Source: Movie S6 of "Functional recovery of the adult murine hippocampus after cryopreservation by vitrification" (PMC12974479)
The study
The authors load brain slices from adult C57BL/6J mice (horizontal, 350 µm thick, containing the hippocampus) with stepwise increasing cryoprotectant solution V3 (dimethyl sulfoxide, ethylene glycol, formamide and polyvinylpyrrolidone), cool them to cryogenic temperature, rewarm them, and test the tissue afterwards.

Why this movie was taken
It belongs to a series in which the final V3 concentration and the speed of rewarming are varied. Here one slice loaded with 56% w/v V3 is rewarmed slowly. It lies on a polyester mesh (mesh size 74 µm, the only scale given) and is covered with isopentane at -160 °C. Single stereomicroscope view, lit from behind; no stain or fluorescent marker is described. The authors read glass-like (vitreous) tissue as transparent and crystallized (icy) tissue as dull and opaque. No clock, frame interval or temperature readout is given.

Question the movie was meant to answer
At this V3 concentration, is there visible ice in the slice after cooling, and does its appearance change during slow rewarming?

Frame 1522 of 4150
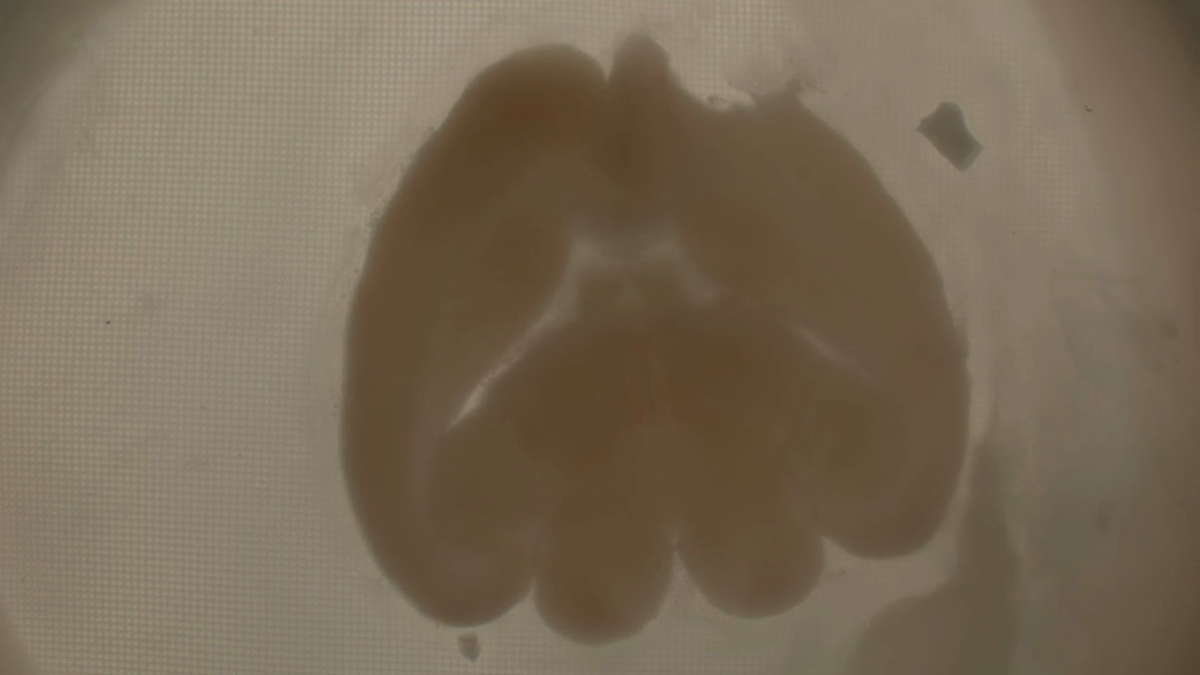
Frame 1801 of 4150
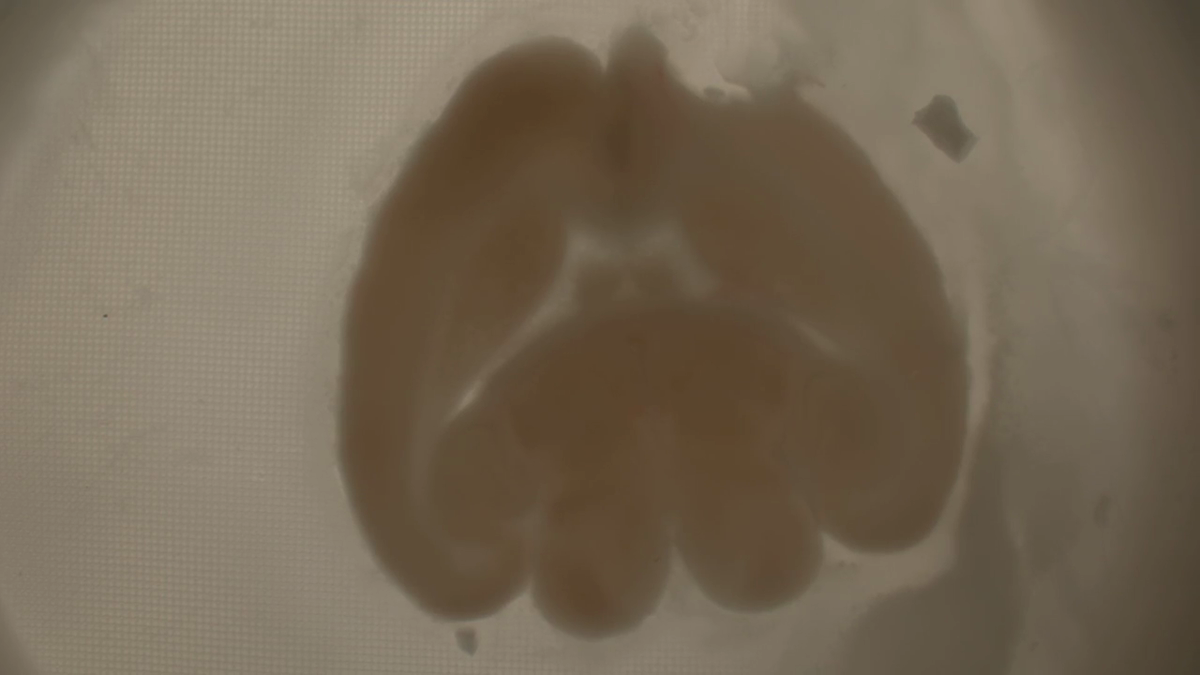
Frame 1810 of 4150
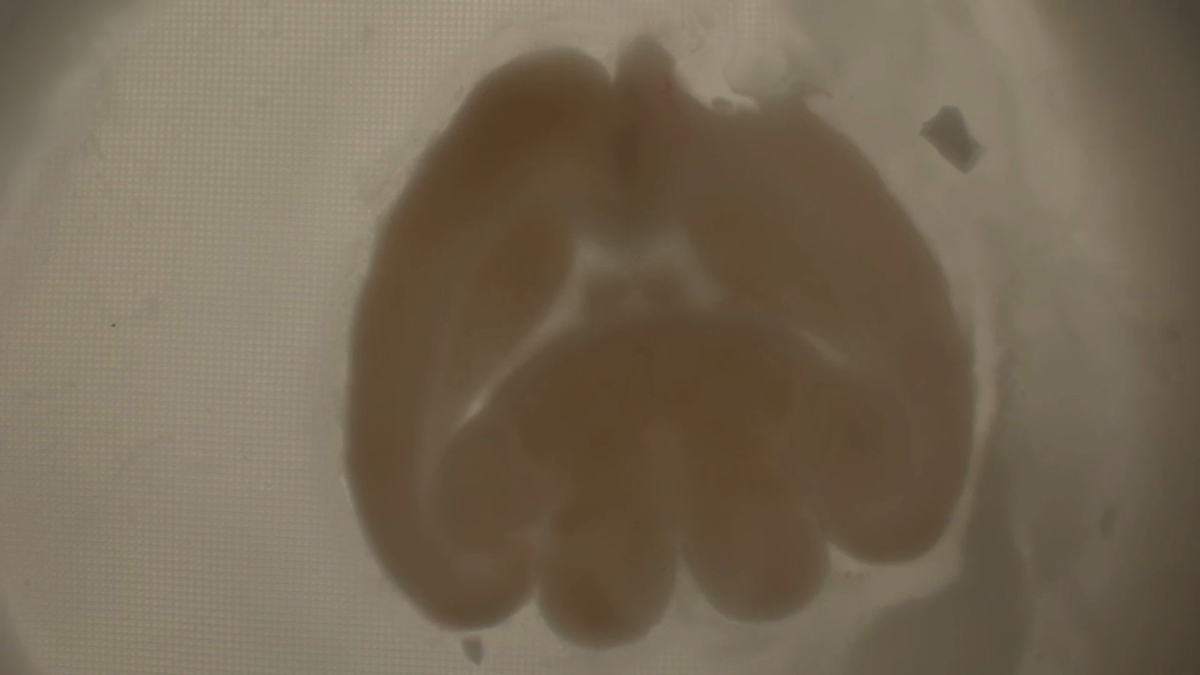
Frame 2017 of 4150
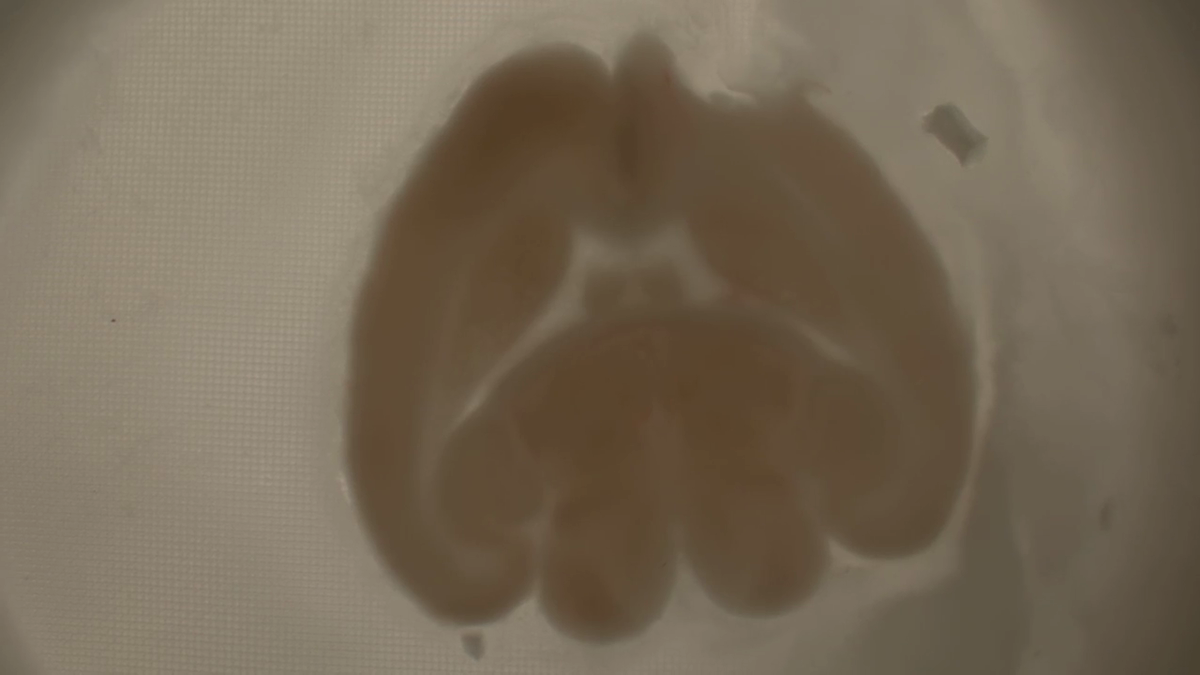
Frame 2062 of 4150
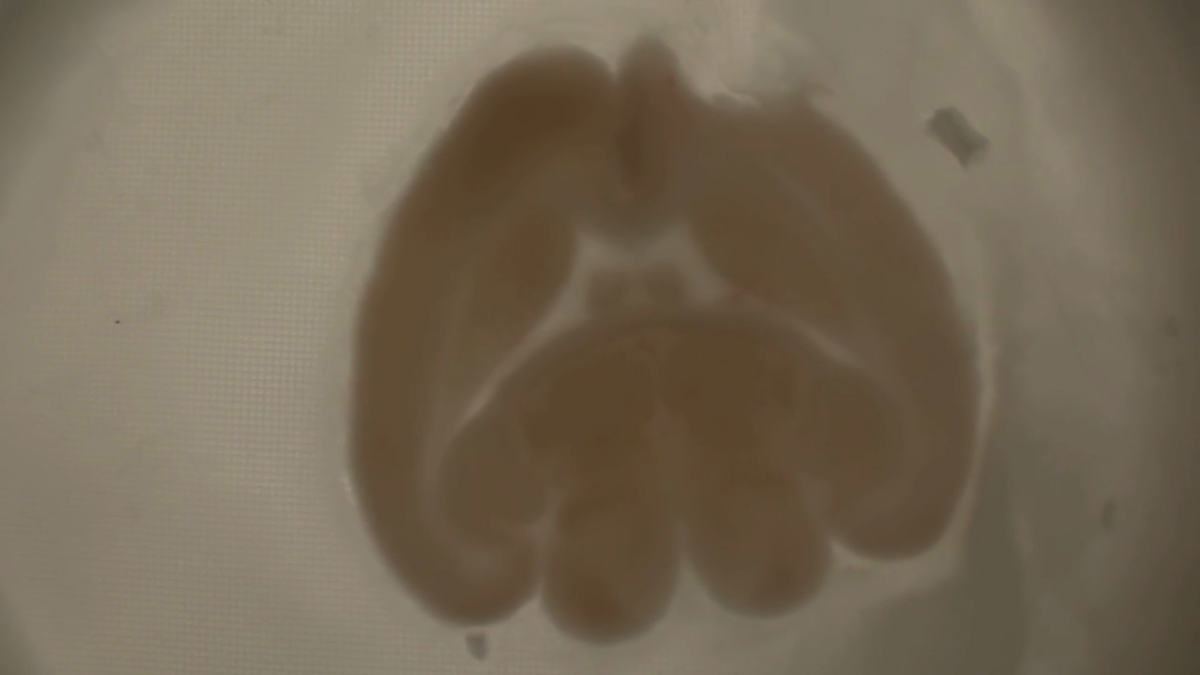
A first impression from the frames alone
A mostly translucent 56% V3 slice turns wholly opaque and then clears again. Seen: the slice is translucent at 1067, its lateral cortex is dark at 1186, nearly all of it is opaque by 1423-1522, and it is translucent again by 3794. The opacity follows anatomy and moves with the slice. Inference: ice grows from a mostly glassy state during slow rewarming and later melts. An inspection only before and after would have missed the ice, so final clarity is not evidence of ice-free rewarming. With no temperature readout, freezing during continued cooling is not strictly excluded.

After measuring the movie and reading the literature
Ice sweeps a slow-warmed brain slice, then melts
One mouse brain slice loaded with 56% cryoprotectant starts nearly clear at very low temperature, turns opaque from one side to the other during slow warming, most likely as ice forms, and then clears again, as the paper's own movie legend already says.

What cannot be tested comes first: this movie has no thermometer, diffraction or calorimetry, so that the opacity is ice and that temperature was rising are inferences. The paper's temperature traces are for baths and a phantom.

What is seen is clear. The slice is translucent, begins to darken on its left side at about frame 1090, is opaque nearly everywhere by about 1500, and clears gradually, half-way near 3144. Eight of 8 tissue regions lose 22-29% of their brightness while far bare mesh changes about 2%. Handling jumps precede the change.

Several measurements qualify this. Off-slice areas on the right also darken and recover, for example 119 to 86 to 115, so the change is not confined to tissue; residual solution freezing is my inference. Recovery is only 67-80% of the dip in 5 of 8 regions. Dark granules before warming show the slice was not ice-free at the start. And the opacity mostly crosses from left to right (rho 0.87) rather than following anatomy.

The best explanation is ordinary devitrification followed by melting. The full cycle occurs in 3 of 3 slices at 54-56%. At 59% there is a slight dip only; an attempt to quantify its mottling failed because focus changed. At 65% brightness is flat, and at 0% and 45% the tissue starts dark and only clears. Each dose is one slice, and movies S2, S3 and S8-S11 were not opened.

The sweep runs left-to-right in 2 of 3 slices and right-to-left in 1 of 3. Areas that darken early tend to clear early in all 3, but in the 56% slice the correlation falls from 0.48 to 0.25 once position is removed. Uneven warming is therefore a suggestion, not a result.

The central claim is already in the source paper. The legend reads 'Complete crystallization during rewarming phase'; the text cites 'transient rewarming phase crystallization'; Fig. S3 shows loss and return of transparency; Fig. 1 says the difference disappears after rewarming. Even one-sided darkening appears in Fig. S2. The nearest other paper I opened judges ice in liver slices by the same clear-versus-opaque test (PMC12821208). Only the measured front direction remains, a minor technical detail. The finding is real and correctly interpreted, but not new.

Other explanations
Freezing during continued cooling (about 2%): the slice was already at cryogenic temperature and the authors label this rewarming; no clock or thermometer, so not formally excluded. Fog, frost or isopentane haze (about 2%): raised from my first draft because off-slice areas darken too; but the left mesh stays stable, slice edges stay visible, and 65% does not do it. Lighting or exposure drift (<1%): far mesh about 2%. Non-ice phase separation or hydrate (about 1%): untested. For the order only: local cryoprotectant deficit predicts first to freeze, last to melt; the weak positive, not negative, correlation (0.25 after position) does not support it as the main cause but does not exclude it.

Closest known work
PMC12974479 (source; opened): same slice, same phenomenon, stated in the legend; nothing of the central claim is left as new, only the measured left-right order. PMC12821208 (nearest other paper opened, passages only): liver slices on a cryomesh judged transparent = no ice, opaque = ice, with a critical rewarming rate; different tissue, rapid warming, no cloud-then-clear movie in the passages read. PMC6208886 (abstract only): critical warming rates for VS55 and DP6 with arteries. PMC4376522 (abstract only): ice crystallization on rewarming treated as a known process.

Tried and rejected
Exposure drift and handling steps as the cause. My first claim that darkening stops at the slice edge is withdrawn. The automatic mask included off-slice darkening; replaced by hand-drawn outlines for S6, S5 and S4. S7's onset map failed because of reframing; its fine-texture index rose along with mesh texture (slice 1.09 to 1.69, mesh 1.51 to 2.71), so it measures focus and cannot confirm mottling. S1 absolute brightness is confounded by falling background (136 to 105); the ratio was used instead.

